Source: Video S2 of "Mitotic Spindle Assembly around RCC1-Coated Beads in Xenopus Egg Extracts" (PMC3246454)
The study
The authors couple single chromosome-associated proteins to inert porous glass beads, about 10 µm in diameter, and put them in metaphase-arrested cytoplasmic extract from Xenopus laevis eggs. They ask what each protein contributes to microtubule organisation when no chromosomes are present. RCC1 is the guanine nucleotide exchange factor for the small GTPase Ran and generates RanGTP.

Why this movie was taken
It is part of the description of how single RCC1 beads and their microtubules behave over time. The bead carries RCC1 without an added motor protein. Rhodamine-labelled tubulin (red) reports microtubules, over a background of unpolymerised tubulin; the bead is green (Alexa Fluor 488 streptavidin). The reaction was supplemented with 8–10 µM wild-type Ran. There are no cells in the field. Single panel, live wide-field fluorescence, 43 frames; the printed clock runs from 0.0 to 21.0 min, so about 0.5 min per frame. No scale bar is visible in the frames shown; the bead's nominal diameter gives an approximate scale.

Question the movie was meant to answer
How are microtubules arranged around a single RCC1 bead over time, and how do the positions of bead and microtubules relate to each other?

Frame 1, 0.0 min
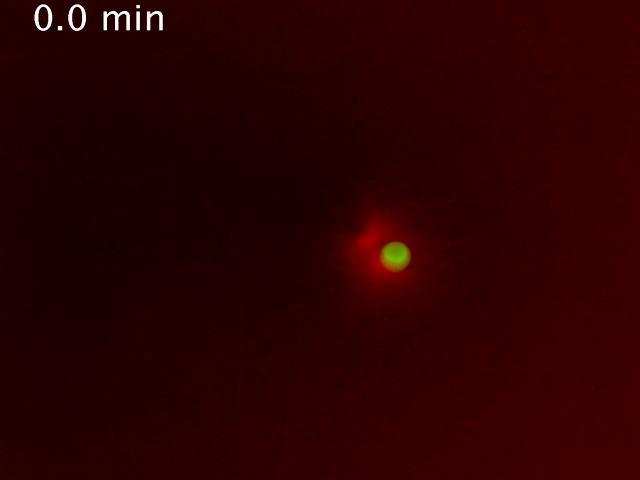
RCC1 on the bead loads Ran with GTP, so the bead stands in for the chromatin in a spindle. In egg extract generally, RanGTP made this way diffuses outward and frees assembly factors such as TPX2 from importins, which promotes microtubule nucleation and stabilisation nearby without centrosomes. Dynein with NuMA then gathers minus ends into poles, while kinesin-5 slides antiparallel microtubules apart. On chromosomes, chromokinesins also push or carry chromatin toward plus ends; this bead has no added motor, although it may still bind some from the extract. The extra wild-type Ran supplies more substrate for RCC1. The experiment therefore asks what the RanGTP signal alone can organise, and whether it can hold its source at the centre of the array.

The reaction is already under way at clock zero: tubulin has polymerised around the bead into a halo reaching roughly two bead diameters from it. The array is lopsided. A compact focus lies to one side, about one bead diameter from the bead's centre, and a ridge of polymer joins it to a second dense patch lying against the same flank of the bead. Faint fibres spread from this region past the bead. The outer focus looks like a single pole, probably of gathered minus ends, though tubulin label does not show polarity. One frame cannot tell whether bead and focus are attached or moving relative to each other.

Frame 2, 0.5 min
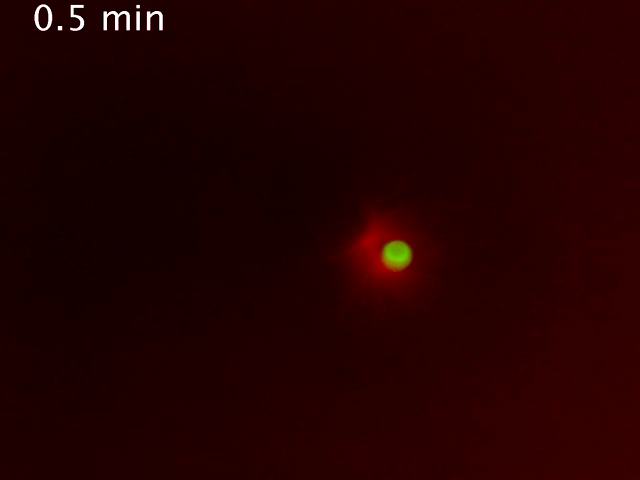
The array holds its lopsided form over this half minute. The dense focus stays on the same side of the bead, about one bead diameter from its centre, and the halo reaches about as far as before. The bead shifts by less than a tenth of its diameter, too little to call movement from a single interval.

A steady outline need not mean static microtubules. In metaphase egg extract, microtubule lifetimes average only about 16–20 s (PMC5814149). The array is therefore probably being renewed by continuing RanGTP-driven nucleation, while motors keep the focus gathered, although tubulin label at this resolution cannot show turnover directly. The surroundings dim across the whole field, but the array's signal above them does not fall with it, so this is probably a change in background light rather than bleaching or consumption of tubulin by the array. Whether the bead is held at this distance from the focus or is drifting slowly is still open.

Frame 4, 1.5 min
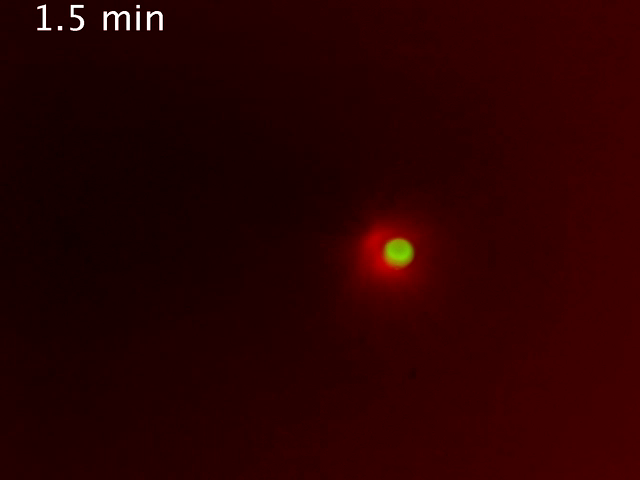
The polar focus is being drawn in toward the bead and is merging with the dense polymer on the bead's flank. At 0.5 min it was still a separate spot about one bead diameter from the bead's centre. By 1.5 min it lies about 0.8 diameters away and forms one continuous cap with the flank patch. Minus-end clustering by dynein and NuMA could pull neighbouring foci together like this within a minute, though microtubules growing in between would also bridge them.

The array is also gaining polymer. Its total tubulin signal above the surroundings rises by about a fifth in this minute, as continued RanGTP-dependent assembly would predict, although a small focus change could add to it. The background rises too, but that alone would not raise the excess.

The bead again moves only about a tenth of its diameter, in a steady direction, and the array remains one-sided. RanGTP production is therefore building microtubules around the bead without, so far, centring it or producing an opposite pole.

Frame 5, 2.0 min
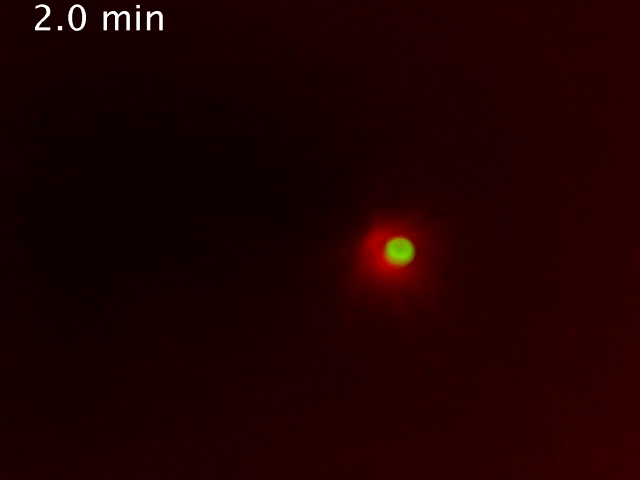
The array keeps its one-sided organisation: a cap of dense microtubules covers one flank of the bead, with the former outer focus as its far corner, about 0.8 bead diameters from the bead's centre. The bead moves by only a few percent of its diameter, still in the same direction. RanGTP made at the bead supports polymer all around it, since faint fibres splay outward on the far side too. Yet no second focus appears there. A diffusible signal spreading evenly from the bead would not by itself choose a side, so the asymmetry probably comes from motors that gather minus ends into a single pole, with the bead left off-centre among the outward-pointing microtubules.

The cap stays continuous as the surroundings dim across the field, so the merging seen at 1.5 min was not just a brighter background. Total polymer signal changes little in this half minute. The focus is now closer to the bead than it was at 0.5 min, which fits a mechanical link that draws them together but does not prove one.

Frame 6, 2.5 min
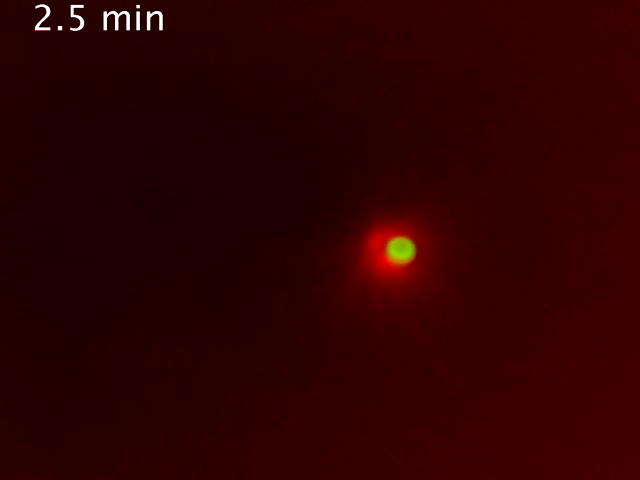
RanGTP made at the bead keeps adding microtubules to the same one-sided array. The array's total signal above the surroundings rises by about 15% in this half minute and is now nearly half as large again as at 0.0 min, when the background was about as bright. The extra brightness is therefore mostly real polymer, though a focus change could contribute. Dense microtubules cap one flank of the bead, the cap's far corner lies about three quarters of a bead diameter from the bead's centre, and fibres fan out past it, away from the bead.

The bead shifts by only a few percent of its diameter, but every step so far has gone roughly the same way and they now add up to about a quarter of a diameter in 2.5 min. This is slow drift rather than jitter. The cap moves along as well, so nothing yet shows microtubules pushing the bead outward. No second pole has appeared on the bead's far side. If motors are sliding microtubules apart here, they have not yet produced a visible bipolar array, and the RanGTP source remains off-centre.

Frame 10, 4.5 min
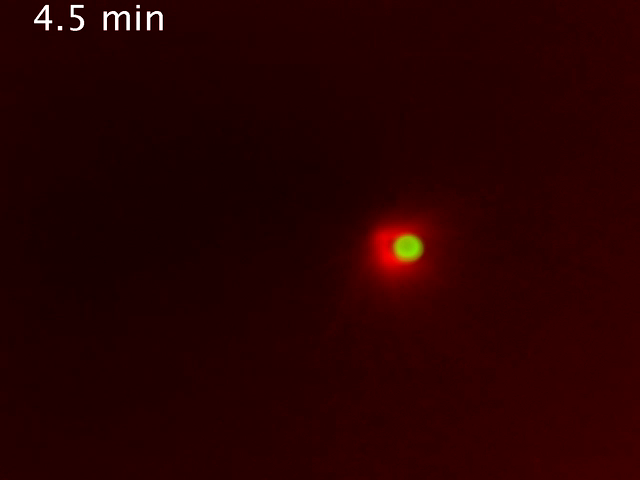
The bead and its microtubule array keep drifting together, with the bead leading and the dense cap trailing. The slow drift present since 0.0 min carries the bead about another quarter of its diameter, roughly 2.5 µm in 2 min. The cap follows, so its far corner stays a little under one bead diameter from the bead's centre. This steady spacing gives no sign that microtubules are pushing the bead out of the array. Shared movement fits a mechanical link, but flow of the extract could carry both, and no independent landmark tells these apart.

Total polymer signal still rises, now by only about 6% in 2 min, even as the surrounding signal dims. Microtubules are therefore probably still accumulating on the focused flank through RanGTP-dependent assembly and minus-end gathering, more slowly than before, although a focus change could contribute. The bead remains off-centre, with no opposite pole.

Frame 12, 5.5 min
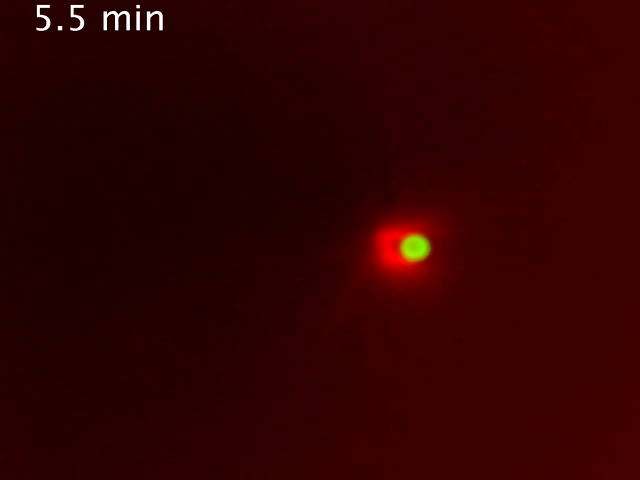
The bead is now moving away from its microtubule focus as well as drifting with it. It advances about a quarter of its diameter, roughly 2.5 µm in 1 min and faster in the second half. The outer edge of the dense polymer follows by less than half that distance, so the array lengthens between bead and focus. This weakens my earlier reading of constant spacing with no sign of pushing: flow carrying everything equally would not separate them. Plus-end-directed motors recruited from the extract, microtubule growth against the bead, or sliding could drive the bead outward, but the separation is still small.

Dense polymer curves around a dimmer patch beside the bead, so microtubules probably run as bundles on either side of it. A faint straight bundle extends behind the focus, reaching about four diameters from the bead. Much of the array's extra brightness comes with the field-wide rise in signal; above the surroundings its total rises only about 5%. No opposite pole is visible.

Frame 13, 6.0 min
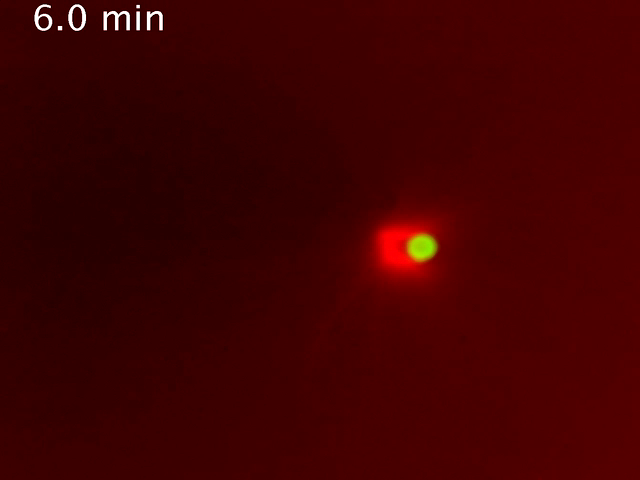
The bead keeps moving outward from its pole, so the separation I called marginal at 5.5 min is now a trend. In this half minute it advances about a fifth of its diameter, roughly 2 µm, while the outer edge of the dense polymer follows by less than a tenth. That edge now lies about one and a half bead diameters from the bead's centre. Extract flow carrying everything together would not stretch the array this way. Plus-end-directed motors recruited from the extract could carry the bead, or growing or sliding microtubules could push it, but the tubulin label cannot distinguish these.

Microtubules fill the lengthening space rather than leaving a gap: a broad, blunt block of polymer trails the bead, suggesting that assembly or sliding keeps pace. Some of its brightness comes from the field-wide rise in tubulin signal. The dimmer patch stays against the bead as it moves, so it may mark bundles gripping the bead's sides, or simply optical distortion by the glass. The array still has one dense side.

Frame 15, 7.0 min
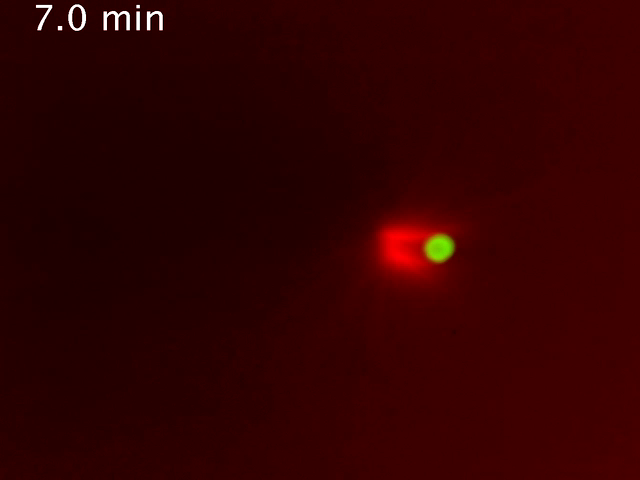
The bead is moving outward along its array while the polar end stays almost still. It advances just over half its diameter, roughly 6 µm in 1 min and slightly faster in the second half. The outer edge of the dense polymer barely moves, so it now lies about two bead diameters from the bead's centre. Flow of the extract as a whole would not produce this.

The microtubules now resolve into two bundles, joined at the polar end and opening toward opposite sides of the bead. The dim gap between them lengthens as the bead advances, which favours real bundles over the distortion by glass I suggested at 6.0 min. Bundles gripping the bead's flanks could let plus-end-directed motors recruited from extract carry it, as chromokinesins do chromatin. Poleward flux in egg-extract spindles is typically about 2 µm/min, so sliding at that rate alone looks too slow, but pushing by growing microtubules remains possible. RanGTP still has not held its source at the centre.

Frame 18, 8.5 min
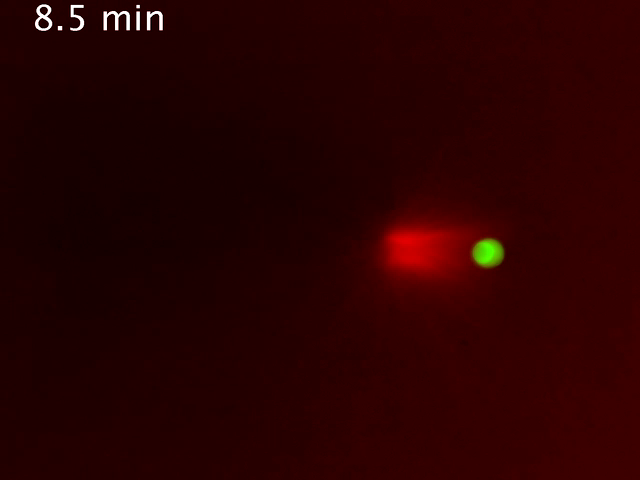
The RCC1 bead is now outrunning its dense microtubules. It advances about half its diameter every 0.5 min, a steady pace near 10 µm/min and faster than before. The polar edge moves only about a fifth of a bead diameter over the whole 1.5 min, leaving it roughly three and a half diameters from the bead's centre. A faint speck in the extract also drifts the same way, but only about a fifth as far as the bead, so flow explains little of the motion.

The two bundles now run nearly parallel, and the dense polymer fades before reaching the bead. Only sparser microtubules span the gap, which weakens my suggestion that thick bundles grip its flanks. A few microtubules could still suffice for recruited chromokinesins, although purified Xkid walks at only about 6.6 µm/min (PMC13581288). Plus ends in egg extract grow at roughly 10–20 µm/min (PMC10881172, PMC5814149), fast enough to keep up and push. Dynein on the bead could also pull it if some microtubules point the other way.

The sharp polar edge and tapering bead side fit gathered minus ends with plus ends toward the bead. Because individual microtubules are short-lived, the dense block must be renewed, and its total signal still rises by about an eighth; RanGTP still reaching it or self-sustained nucleation would explain this.

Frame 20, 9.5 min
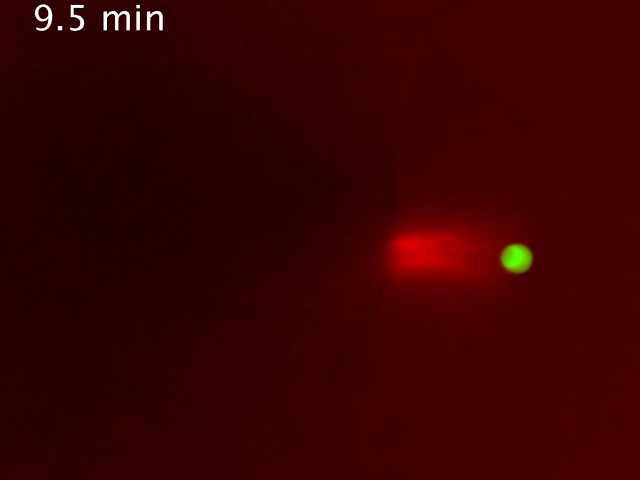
The RCC1 bead keeps travelling outward, and the polymer behind it lengthens into a streaked trail. The bead advances about 0.9 of its diameter, close to 9 µm in 1 min, with the second half no faster than the first. The polar edge shifts by less than a fifth of a diameter, so it now lies nearly four diameters from the bead's centre.

Dense microtubules extend farther along the bead's path, and several fine bundles fan slightly toward it. This growth is visible even while the surrounding tubulin signal is dim, so the later field-wide brightening does not explain it. The bead is therefore not simply outrunning its array, as I put it at 8.5 min. RanGTP from the moving source probably promotes assembly along its path, although sliding of existing microtubules could also contribute. Only sparse polymer reaches the bead, so whether recruited plus-end-directed motors pull it or growing microtubules push it remains unresolved. Still no opposite pole has formed ahead of it.

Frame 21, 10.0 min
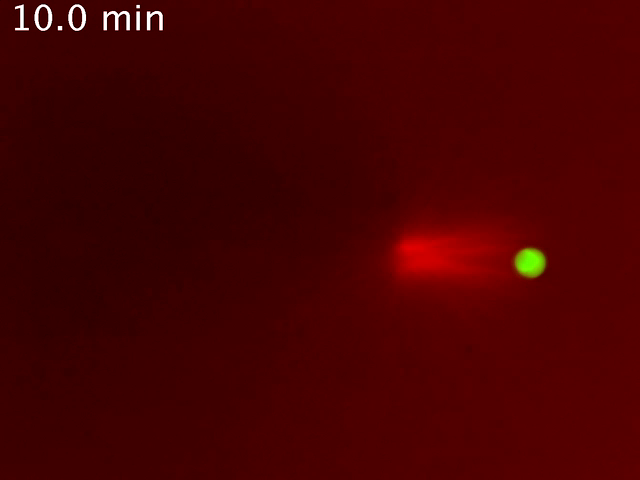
The RCC1 bead continues outward, but this time the polar end moves noticeably with it. The bead advances just under half its diameter in 0.5 min, still about 9 µm/min, while the polar edge shifts about a fifth of a diameter, much more than in recent intervals. Both also move sideways by a small amount. Over the preceding minutes a faint speck in the extract moved sideways about as much as the pole did, so slow extract flow probably accounts for that part. In this half minute, however, the speck barely moves forward, so the pole's forward step is more than flow at that spot and a mechanical pull through the array becomes more likely. The separation of bead and pole still grows by about a quarter of a diameter, to just over four diameters, so the bead is still moving along the array.

Fine microtubule bundles now splay from the dense polar block almost to the bead, the outer ones directed toward its two flanks. That strengthens the case for a physical connection that recruited motors could use, though microtubules growing against the bead could look the same. The field-wide rise in tubulin signal may make these sparse bundles easier to see, so their apparent extension is not firm evidence of new assembly.

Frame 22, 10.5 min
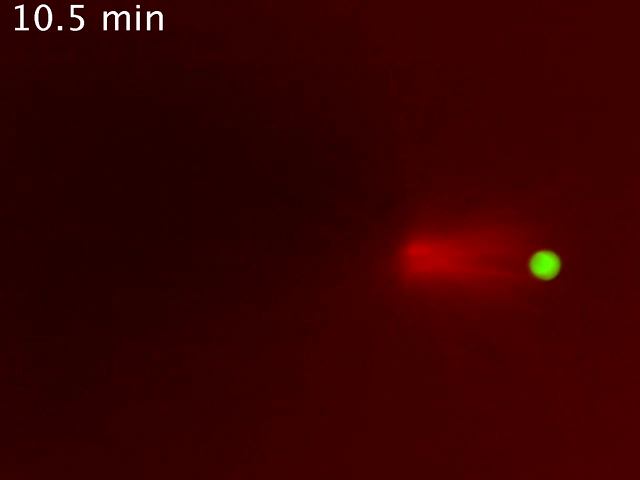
The pole is now following its RCC1 bead for a second interval in a row. The bead advances just under half its diameter, still about 9 µm/min, and the polar end shifts about a quarter of a diameter the same way. Their separation therefore grows by only about a fifth of a diameter, to roughly four and a half, or about half the rate before 10.0 min. Added extract flow should have sped up the bead too, unless its motion along the array slowed at the same time. The unchanged speed slightly favours a pull on the pole through the microtubules, but slow drift remains possible without a clear landmark.

A fine bundle still reaches almost to one flank of the bead although the surrounding tubulin signal has dimmed, so I was too cautious at 10.0 min: this sparse extension is real polymer. Such bundles could be tracks for recruited plus-end-directed motors, whereas microtubules merely pushing the bead would not tend to drag the pole after it.

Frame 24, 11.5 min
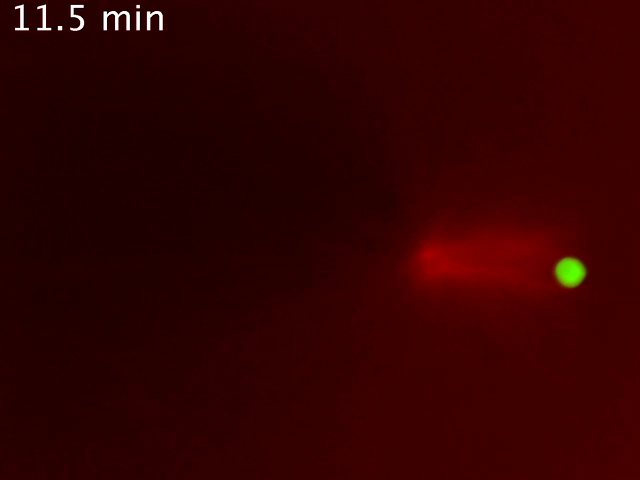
The RCC1 bead and its pole are becoming a travelling pair, as the pole speeds up behind a bead moving at constant speed. The bead advances about 0.85 of its diameter in 1 min, close to 8.5 µm. The polar end follows by about half a diameter, more of it in the second half. Separation reaches nearly five diameters and is growing more slowly. Added extract flow should have sped up the bead as well, so a pull through the microtubules now looks likelier, though unseen drift could still contribute.

The array is also redistributing: the polar block dims and loses its blunt edge, while two long bundles, with a dimmer gap between them, extend toward the bead. They do not flank it evenly; the bead lies closer to one bundle, with about two thirds of the nearby polymer on its other side. Total polymer signal has stopped rising, so this is a shift of material rather than overall growth. RanGTP near the moving bead may favour assembly there while older polar microtubules turn over, or motors may slide polymer toward the bead. Recruited motors pulling along these bundles would fit, but no motor is visible here.

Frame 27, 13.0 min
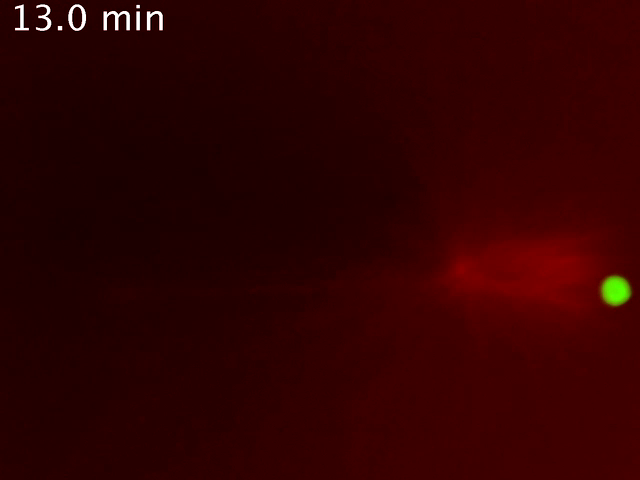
The RCC1 bead and its pole now travel as an extended pair, and both have sped up. The bead covers about 1.6 diameters in 1.5 min, near 11 µm/min, while the pole follows by about 1.2. Their separation grows slowly to just over five diameters. Because both gained similar speed and share a sideways shift, flow or drift is again plausible for part of this motion; I gave it too little weight at 11.5 min.

The array now resembles half a spindle. The pole shrinks to a dimmer spot as bundles bow apart around a darker centre and splay widest near the bead, more polymer lying there than at the pole. Assembly favoured by RanGTP near its moving source, with dynein and NuMA probably gathering minus ends behind, would produce this polarity. The bead trails off to one side of the splayed end, and the bundles fade short of it, so any pulling contact is unresolved. No opposite pole forms.

The pole also sends out fibres of its own. A faint straight strand runs from it, away from the bead, for more than ten bead diameters. Neither bead nor pole has ever been that far back, so these microtubules probably grew or slid outward from the pole rather than being left behind.

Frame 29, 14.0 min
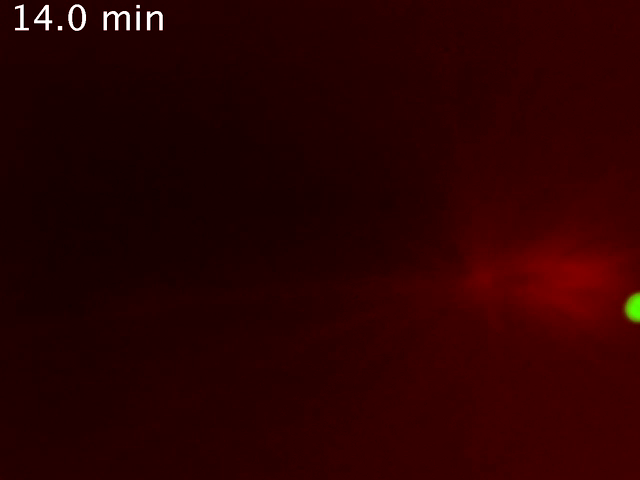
The RCC1 bead and its pole now travel as a pair at nearly fixed spacing. The bead advances about one diameter in 1 min, a steady 10 µm/min, and the pole follows by about 0.8, keeping the distance near five diameters. That could be a balance between outward force on the bead and drag on the pole, transmitted by microtubules. But a bright stretch of the strand far behind the pole moves about 0.7 of a diameter in the same direction. Either the pole drags the strand along or extract flow carries all three, so much of this minute's motion may be shared drift. The bead is partly cut off by the field edge, so its spacing is less certain.

Polymer keeps shifting from pole to source: the pole dims further and a dim neck appears between it and the bundles, which stay dense near the bead although the surrounding signal falls. RanGTP-favoured assembly near the bead, with older polar microtubules turning over, would fit, as would sliding toward it. The bundles still lie mostly to one side of the bead's path; uneven pulling or sideways drift could cause this. Fainter fibres radiate from the pole in several other directions, as from a small aster.

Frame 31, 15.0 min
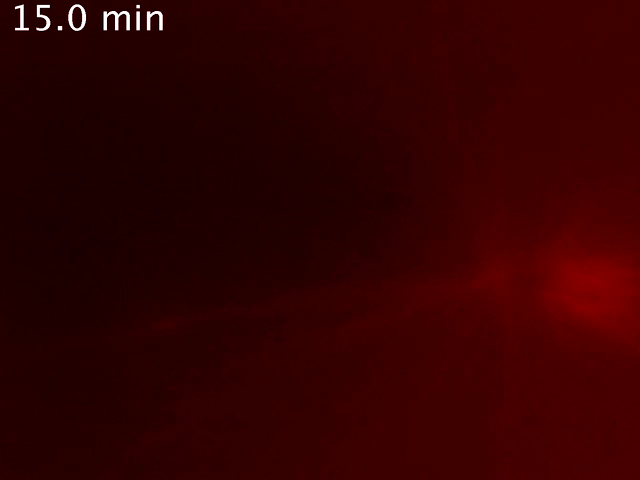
The RCC1 bead is leaving its old pole behind again as it travels out of the field. It advances about 0.4 of its diameter in the first half minute, near 8 µm/min, before disappearing from view, so bead-to-array spacing can no longer be read. The faint pole shifts only about a third of a bead diameter over the whole minute, so the nearly fixed spacing I described at 14.0 min was temporary.

The dense microtubules nearer the bead move farther than the pole, about half a diameter or slightly more, and the dim neck between them widens into a gap. RanGTP from the moving bead is probably sustaining fresh polymer while older polar microtubules depolymerise; sliding toward the bead could also contribute.

The old pole is now the centre of a sparse aster: a long strand and a second fibre diverge from it on the side away from the bead, and shorter fibres leave it sideways. They are probably microtubule bundles grown outward from the gathered minus ends, since the bead never passed through that region, although the field-wide rise in signal makes them easier to see.

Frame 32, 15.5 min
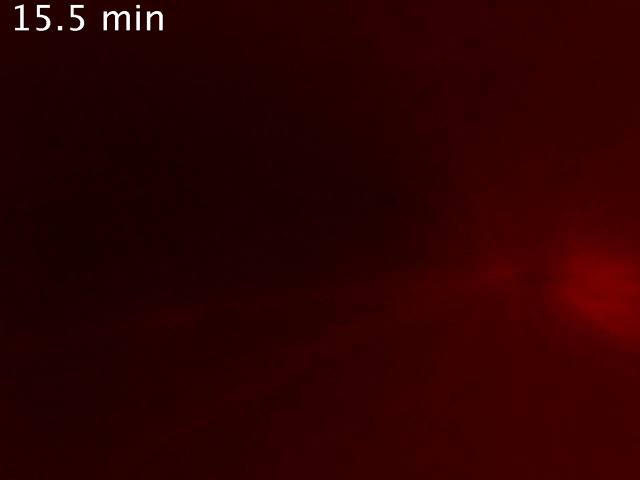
The dense microtubules continue along the route the RCC1 bead took, and remain separated from the old pole by a dim gap. Their pole-facing edge moves about a third of a bead diameter in 0.5 min and the faint pole about a quarter, so the gap persists but widens little in this step. RanGTP from the bead, now out of view, probably favours new polymer on its side while microtubules in the gap depolymerise faster than they are replaced. Sliding of the dense bundles toward the bead could keep the same gap open, and tubulin label cannot separate the two.

A brighter stretch of the trailing strand shifts about as far as the pole, so the two are either still joined and dragged along or both drifting. Strand and second fibre still converge on the pole. A similar bundle already extended behind the focus at 5.5 min, so the pole has probably supported outward fibres for much of the movie. The strand's fading is not clear evidence of disassembly, because tubulin signal falls field-wide.

